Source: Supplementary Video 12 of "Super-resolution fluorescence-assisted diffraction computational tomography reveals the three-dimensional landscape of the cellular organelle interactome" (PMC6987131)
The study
The authors build a microscope that combines label-free optical diffraction tomography (ODT), which maps refractive index in 3D, with 2D super-resolution fluorescence imaging (Hessian structured illumination microscopy), and use it to follow organelles in living cells.

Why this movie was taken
It is one of the examples of the endoplasmic reticulum (ER) and mitochondria imaged together. The cell is taken to be a COS-7 cell (African green monkey kidney line; not restated for this movie) expressing KDEL-EGFP, an ER marker. Single panel: the KDEL-EGFP signal is overlaid, evidently in red, on the grey ODT image. Grey level is refractive index difference (Δn, bar from -0.013 to 0.027; brighter is higher). Mitochondria carry no dye here; the paper identifies worm-like, bent structures in ODT images as mitochondria. No drug treatment is mentioned. Printed clock (min:s) runs from 00:00 to 16:35, 200 frames, about 5 s apart. Scale bar 1 µm.

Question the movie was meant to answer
How do the ER and a mitochondrion move and change shape relative to each other over time?

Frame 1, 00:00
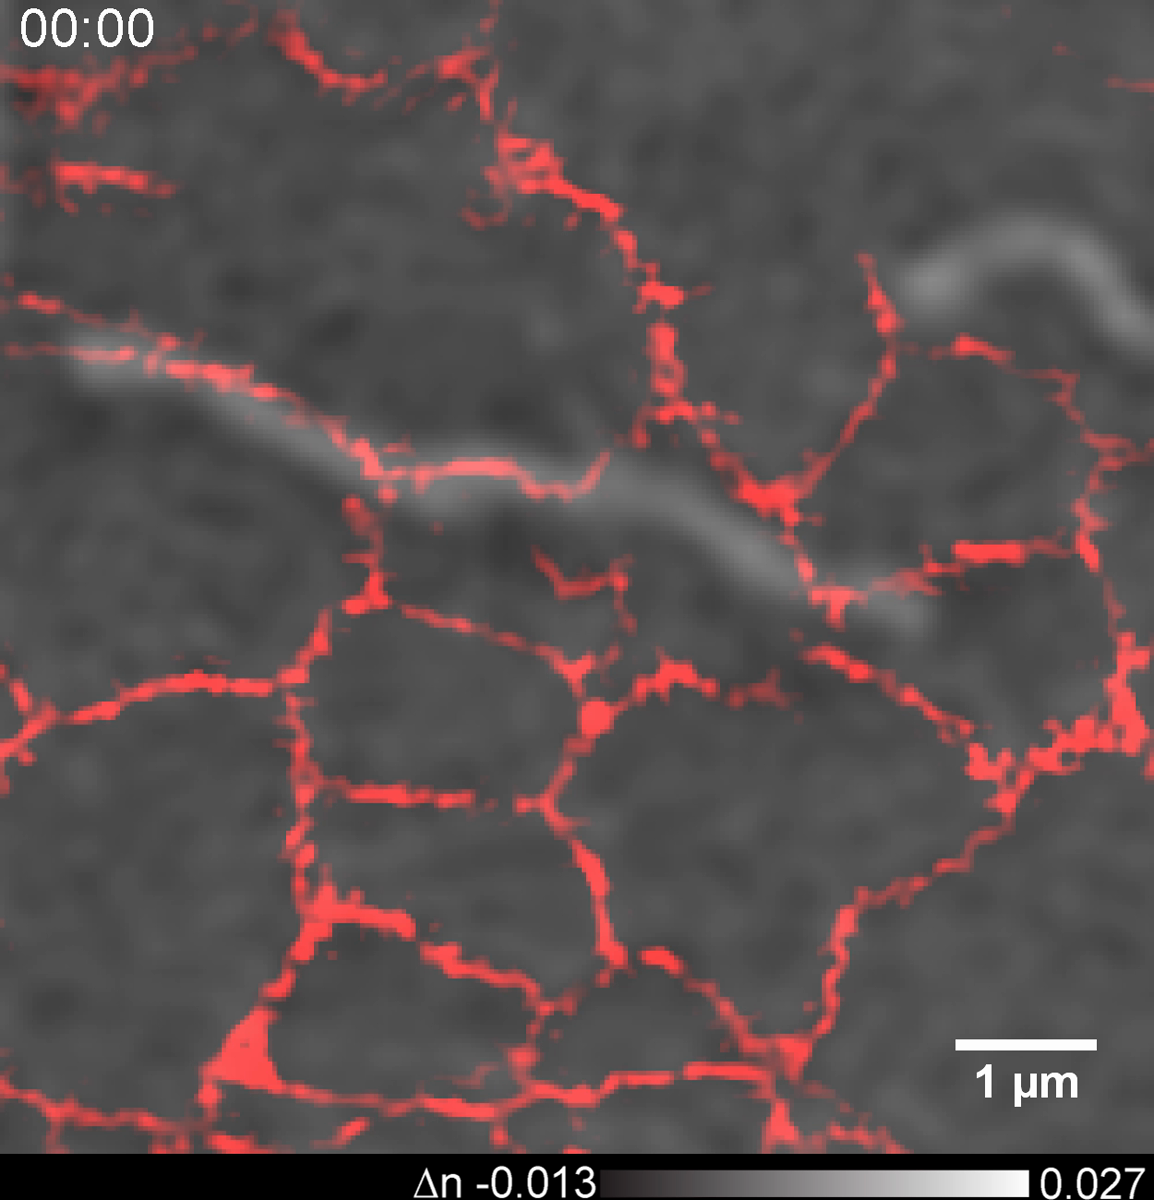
This is the thin outer part of a cell, where the ER forms a network of membrane tubules and mitochondria lie threaded through it. KDEL-EGFP fills the ER lumen, because its KDEL tag returns escaped protein to the ER. The mitochondria are unlabelled and stand out because their dense, protein-rich interior raises the refractive index. In other cells, motors pull ER tubules along microtubules, atlastins fuse them into three-way junctions, and tethers hold ER close to mitochondria for calcium and lipid exchange and to help set where mitochondria divide. The movie asks how far the two organelles move and reshape together.

At the start the ER is a well-connected network, with tubules meeting at three-way junctions around polygons of cytosol about 1 to 3 µm across; one junction is widened into a filled triangle, probably a tiny sheet. A mitochondrion about 6 to 7 µm long lies across it, gently bent and unbroken. An ER tubule follows its left half closely, and another junction meets it near the right end. A second, arched mitochondrion ends beside a tubule tip. Such alignment suggests contact, but overlap in this overlay cannot prove tethering. A few tubules seem to end freely; they may be growing tips or may leave the focal plane.

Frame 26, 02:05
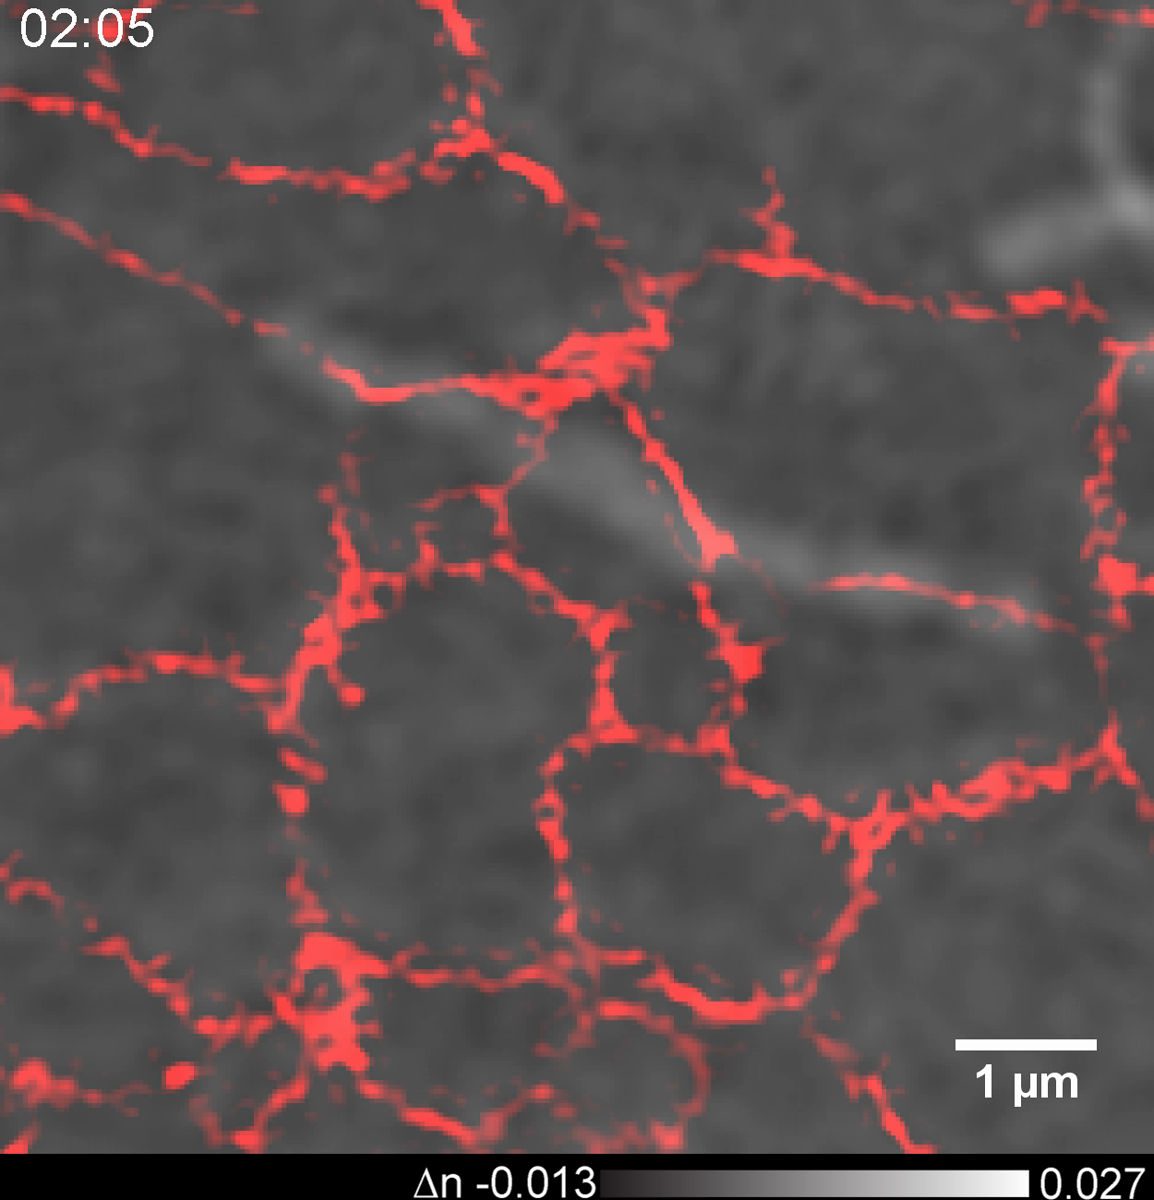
The mitochondrion flexes and briefly sprouts, then creeps lengthwise while the ER rebuilds around it. By 00:10 a side branch roughly 0.6 µm long points from its middle towards the network below; it is almost gone by 00:20. By 00:25 the organelle kinks near there and its right half swings down. In other cells the kinesin KIF5B extends and retracts such thin tubules, mostly at ER contacts (PMC7478960); no motor is reported here. ER follows the right half from about 00:15, and by 01:50 it reaches along the tip.

After this the left end withdraws steadily, about 1.4 µm in all. The right end falls back slightly, then advances after about 01:25 for a net 0.8 µm, so the organelle shortens by about 0.6 µm. ER junctions to its lower left stay near their places, so this is not whole-field drift. The pair may share a microtubule track or be tethered.

ER remodels faster: a crossbar between two polygons disappears, a junction above the mitochondrion thickens into a dense patch, and the filled triangle opens a small hole, as a sheet turning into tubules might. The second mitochondrion loses its arch within 20 s and separates from its ER neighbour, so bending is quick and that proximity was not lasting.

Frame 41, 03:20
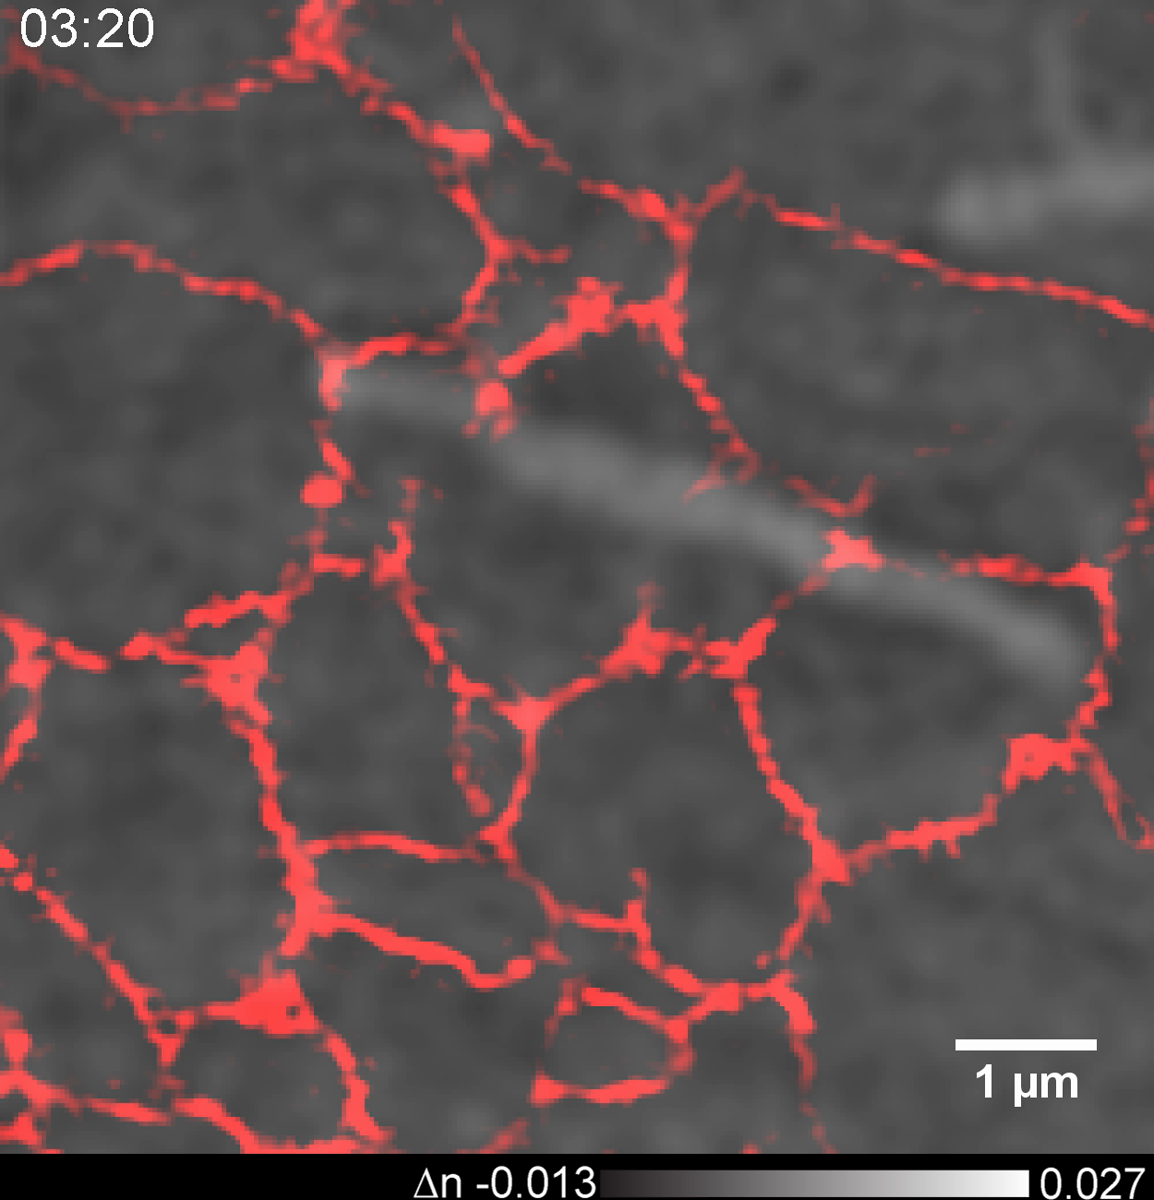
The mitochondrion does not creep steadily but shuttles: its right end slips back about 0.4 µm by 02:40, then advances more than it lost, ending a few tenths of a µm beyond its 02:05 position. The left end follows a similar course, and the organelle straightens. Meanwhile, the second mitochondrion extends slightly the opposite way, so this is local force, probably opposing motors or a pull through shared tethers.

ER contact changes from lining to crossing. The tubule along the right half now runs to a network junction while the mitochondrial tip passes below it, and the left-half tubule bows away. ER remains over the left tip, near a thinner stretch and at a right-hand junction. Such crossings could become division sites, but the mitochondrion stays continuous.

After 02:55 the dense ER patch opens into a small polygon, probably by tubule separation and new fusion, while polygons below merge and re-form. The filled triangle's hole has not widened, which weakens the sheet-to-tubule reading.

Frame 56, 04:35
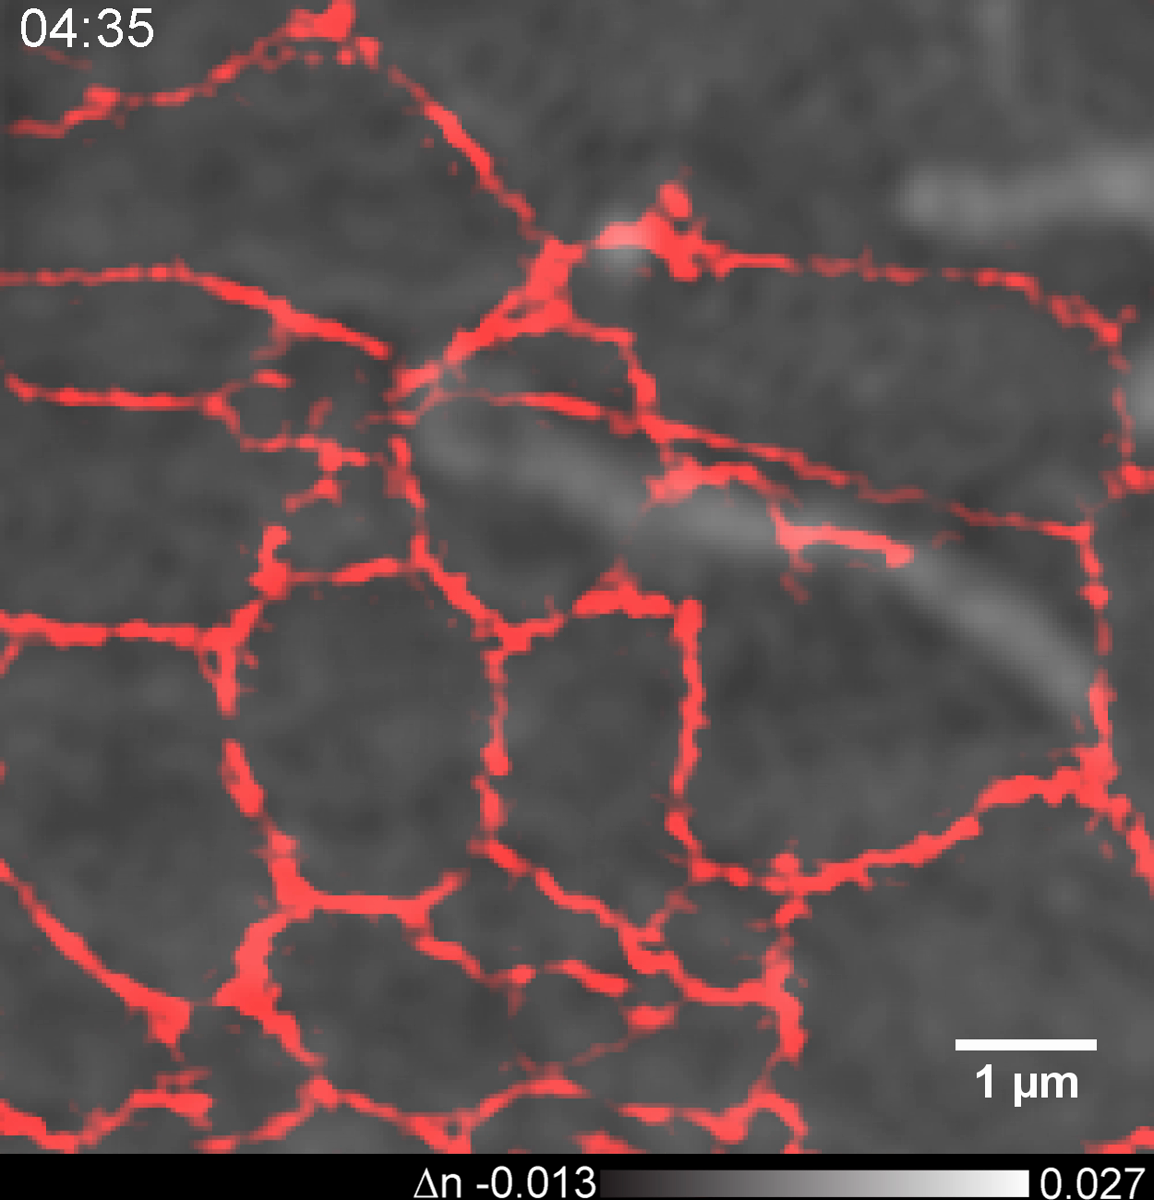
The ER gains a moving partner: a compact, high-refractive-index body, probably a late endosome or lysosome, though a lipid droplet is possible. It emerges against the mitochondrion's upper side at 03:40, then runs about 1.5 µm by 04:00 to the tip of an ER tubule newly extended from the nearby junction. It pauses, streaks back past 04:20 and sits against an ER cluster near its origin by 04:25, about 2 µm in some 10 s. The intermediate positions make one reversing body likely. Such speeds suit motor transport, and the tubule may be hitchhiking on it, as endosomes pull ER in other cells.

The mitochondrion again slips back slightly, then advances until its right tip meets an ER tubule. Its left end lags, retracting mostly after 04:20, and by 04:30 it has curled into a tiny ring around a low-index centre. Folding therefore starts while the right tip is still advancing: the two ends behave independently. ER contact returns from crossing to lining. A tubule lies along the middle from 04:00, and by 04:35 a long one runs alongside and several converge on the curling left end, where ER may help hold or bend it. The organelle remains unbroken.

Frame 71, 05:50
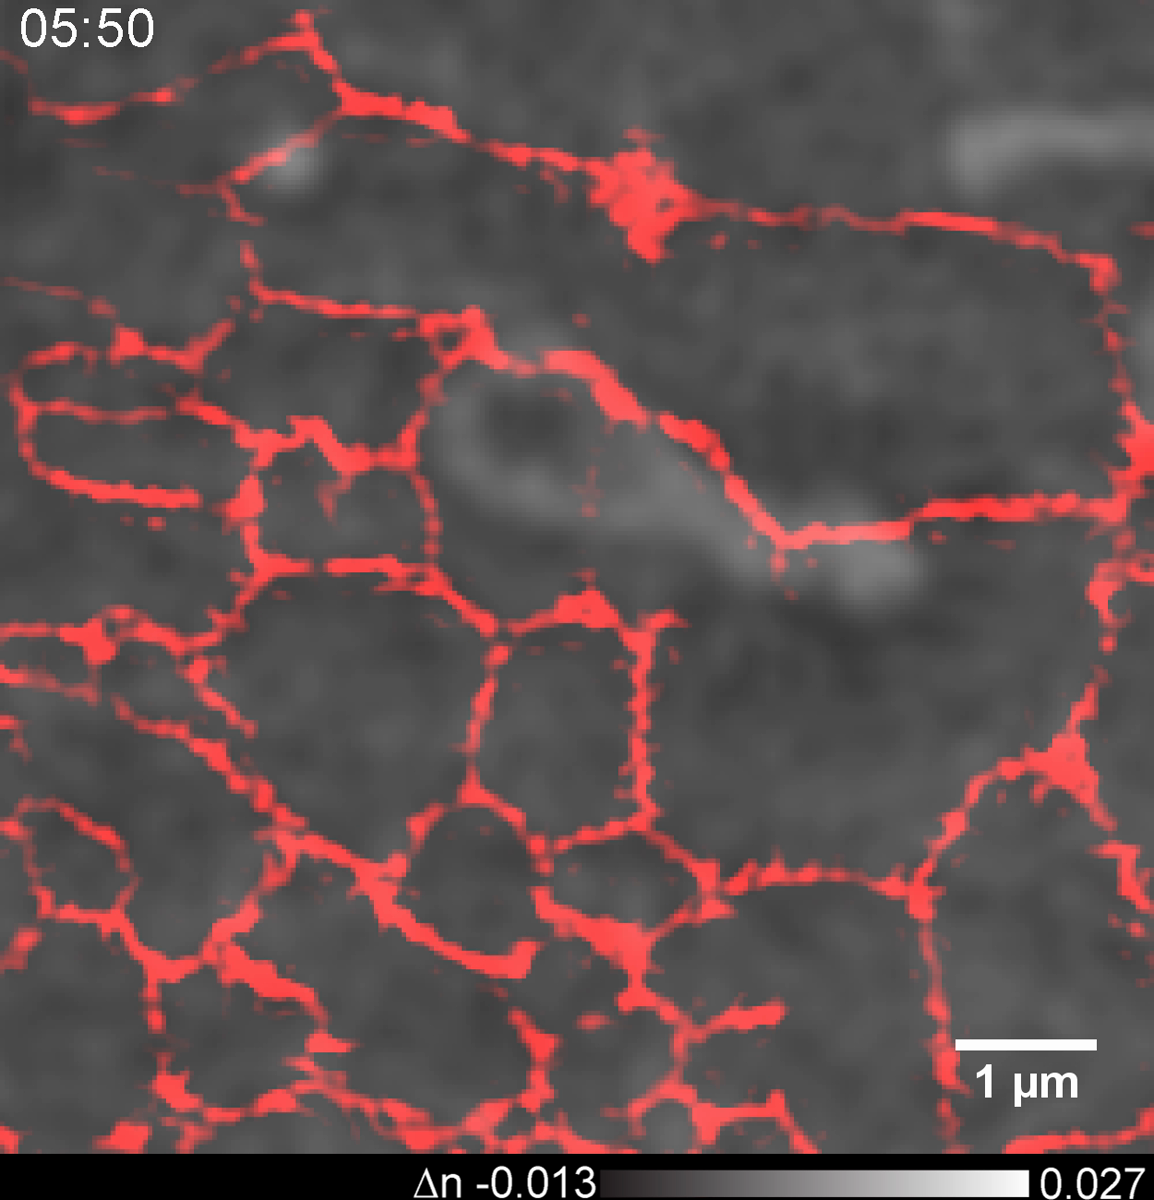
The mitochondrion stops sliding as a rod and its folded end grows. The small ring at its left end persists at 04:45, and only then does the right tip leave the ER tubule it had met, jumping back about 1 µm between 04:45 and 04:50. By 05:00 the loop has opened to a low-index core about half a µm across inside a rim that looks continuous in this plane. The right tip retracts about 0.6 µm more, slowly, by 05:50, while the left edge barely moves. So the curl came before the retraction, and the released length may then have fed the loop. In other cells, depolarized mitochondria shorten without fission into indented spheroids that look like rings (PMC5762872); depolarization and true closure are unproven here.

The ER reorganizes with the fold: a tubule comes to follow the loop's outer edge and continues along the right half. From about 04:40 a short ER stub hangs from this lining across the mitochondrion. The right tip becomes a bulb just beyond it, still joined to the body.

The dense body wanders less than 1 µm until 05:25, then moves about 2 µm by 05:40 at the end of a new ER tubule, strengthening the hitchhiking reading. The old link between the upper ER and the loop is lost; by 05:50 a different strand nearly reconnects them.

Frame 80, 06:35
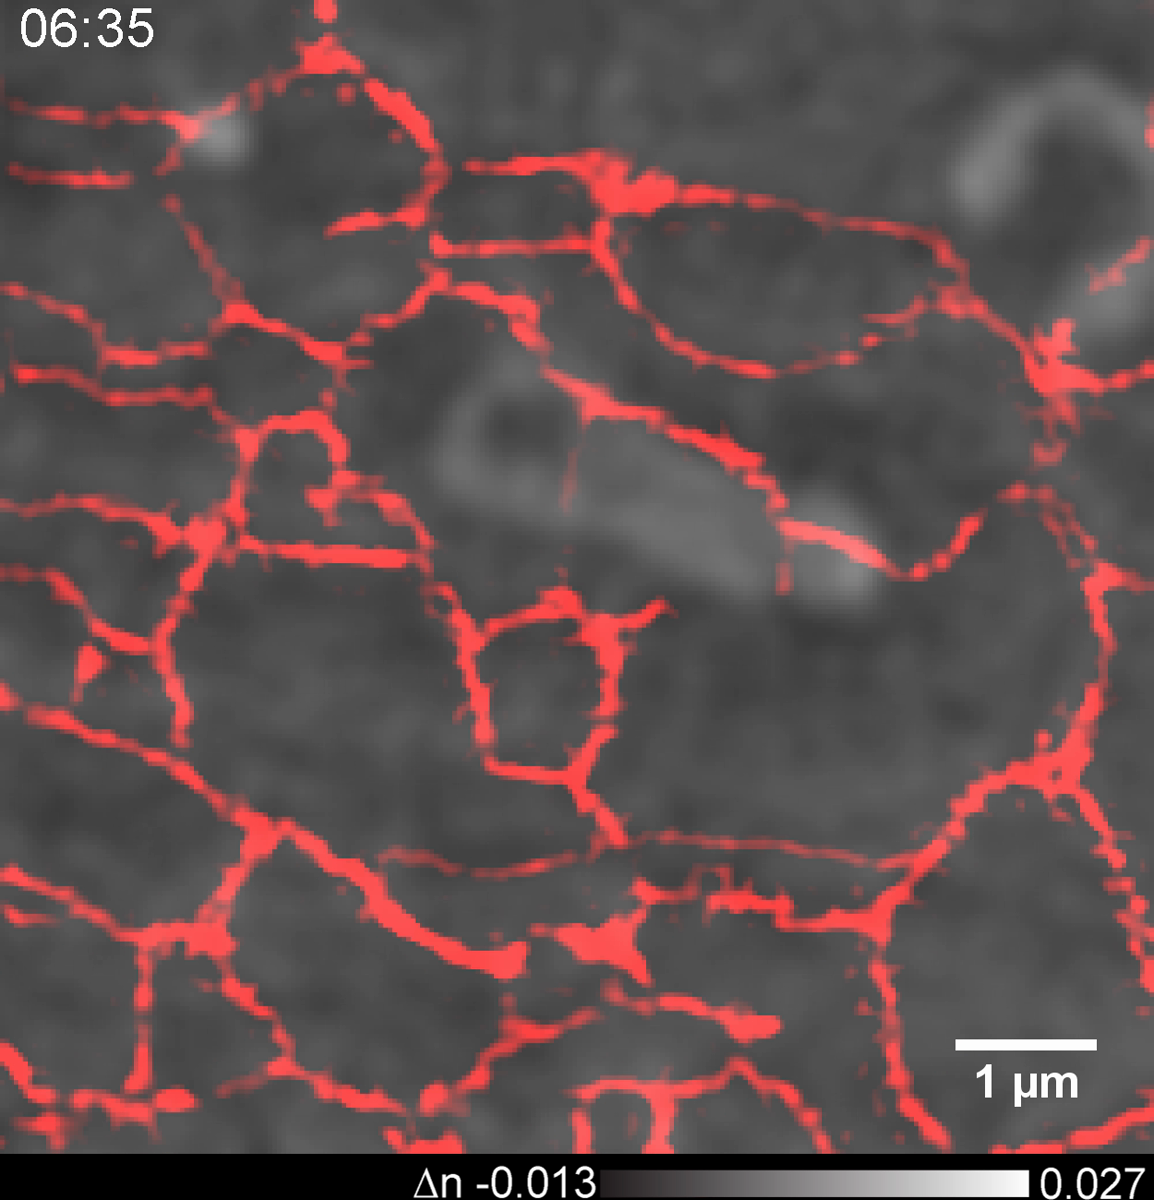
The mitochondrion holds its fold rather than springing straight, while the ER loosens around it. The loop's core stays open, and the stretch beside it broadens, so the organelle is shorter and thicker while its projected area hardly changes: membrane is being repacked rather than lost. Its right bulb hardly moves until about 06:25, then draws back about 0.3 µm. The short ER stub seen since about 04:40 crosses the notch between bulb and body, an arrangement that marks division sites in other cells, but here the refractive-index signal continues across the notch. Another thin strand intermittently crosses beside the loop.

The ER joins the upper network to the loop's edge by 06:00, but the tubule lining the loop's left side detaches around 06:20, and the one above it lifts away by 06:35. Contact persists along the right half. New tubules near the dense ER patch enclose polygons by 06:30–06:35. The dense body creeps about 0.5 µm, keeping its tubule.

The second mitochondrion also bends into an arch after 06:10. It was arched at the start too, so this is probably ordinary flexing under changing cytoskeletal pull; a shared stress remains possible but is not needed to explain it.

